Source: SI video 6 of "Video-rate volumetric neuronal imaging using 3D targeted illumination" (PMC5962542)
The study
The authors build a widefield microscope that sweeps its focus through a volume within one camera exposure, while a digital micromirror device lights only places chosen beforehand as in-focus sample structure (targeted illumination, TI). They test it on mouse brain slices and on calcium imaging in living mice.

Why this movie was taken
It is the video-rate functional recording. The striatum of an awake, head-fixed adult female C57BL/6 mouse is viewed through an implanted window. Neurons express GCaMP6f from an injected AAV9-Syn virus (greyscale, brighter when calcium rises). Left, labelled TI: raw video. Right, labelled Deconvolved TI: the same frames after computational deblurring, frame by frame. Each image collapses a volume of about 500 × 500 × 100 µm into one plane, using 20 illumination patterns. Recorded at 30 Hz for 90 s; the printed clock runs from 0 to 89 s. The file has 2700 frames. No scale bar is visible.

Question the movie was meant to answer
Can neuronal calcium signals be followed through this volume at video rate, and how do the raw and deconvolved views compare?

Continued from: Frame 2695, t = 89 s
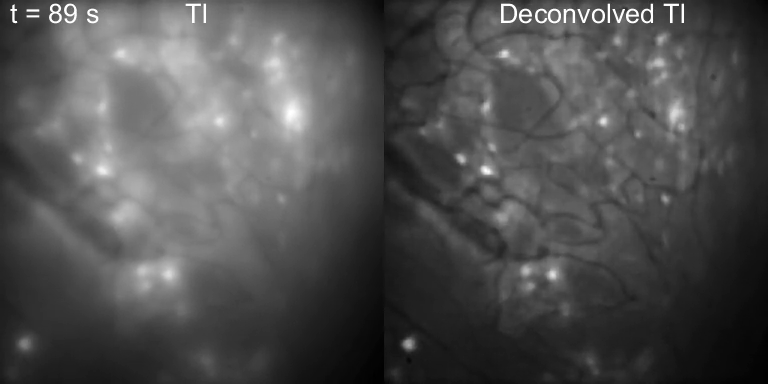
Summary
Striatal neurons integrate cortical and thalamic input. When they spike, calcium enters and GCaMP6f brightens, then normally dims within a few hundred milliseconds. In this awake mouse most of the bright somata kept a steady signal for 89 s, so brightness alone does not show activity. At least fifteen mostly fainter sources changed.

The changes took three forms. Some cells gave transients: the faint cell between the large dark patch and the neuron to its right fired at 43, 61 and 84 s, rising within half a second and fading over 5 to 10 s, while a cell above the patch fired once at 61 s and faded within a few seconds. Some gave plateaus that ended: the cell enclosed by the curling capillary switched on at 40 s and off by 61 s. Others stepped up and stayed, including the neuron to the right of the patch from 20 s, the isolated soma near the branching capillaries from 27 s and the patch-edge cell from 65 s. The small source beside the brightest soma cycled repeatedly until 73 s, then stayed high. Brain shifts, usually 1 to 2 µm and about 3 to 4 µm near 14 s, blurred cells together but did not produce these separate courses. A 3% brightening at 62 s covered vessels too, so it was optical rather than neuropil activity.

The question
Yes, within limits. Calcium in many cells can be followed through the volume: rises completed within about half a second are resolved at the roughly six frames per second examined, and the same events appear in both views. Deconvolution roughly doubles the contrast of cells with their surroundings, separates clustered somata and reveals capillaries, so it makes weak events easier to find without creating them.

The full 30 Hz rate was not tested here. The flattened volume hides each cell's depth, and no electrical recording links signals to spikes. The average brightness of the deconvolved view climbs while that of the raw view falls slightly, so slow trends are safer judged against neighbouring cells.

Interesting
1. Some cells step up and stay up, one for about 69 s. Its later slow loss is close to that of steady bright somata, so bleaching may explain much of it. Sustained firing or a changed calcium set point could hold it. Tonic firing of cholinergic interneurons was judged invisible in endoscopic imaging with a related sensor, whereas bursts were visible (PMC6338468). I am confident of the steps but not their cause. Targeted electrical recording with cell-type labelling would separate these.

2. Decay differs widely between cells carrying the same sensor: about 1 s in the cell above the patch, about 4 s in the first fall of the small source and about 7 s in the cell near the patch after 61 s. Firing may wane at different rates, or heavy sensor expression may slow clearance in some cells. In cultured neurons, GCaMP itself perturbs L-type calcium channels (PMC5904127). My confidence in the difference is high and in either cause low. Evoking fixed spike trains in single cells of known expression would test this.

3. Two neurons fire within half a second at 61 s, and two others near it shortly after; another pair starts near 43 s. Shared input during movement could recruit them, but across the recording the onsets neither cluster clearly nor track brain motion, so confidence is low. Longer recordings with limb and whisker tracking would show whether such groups recur.

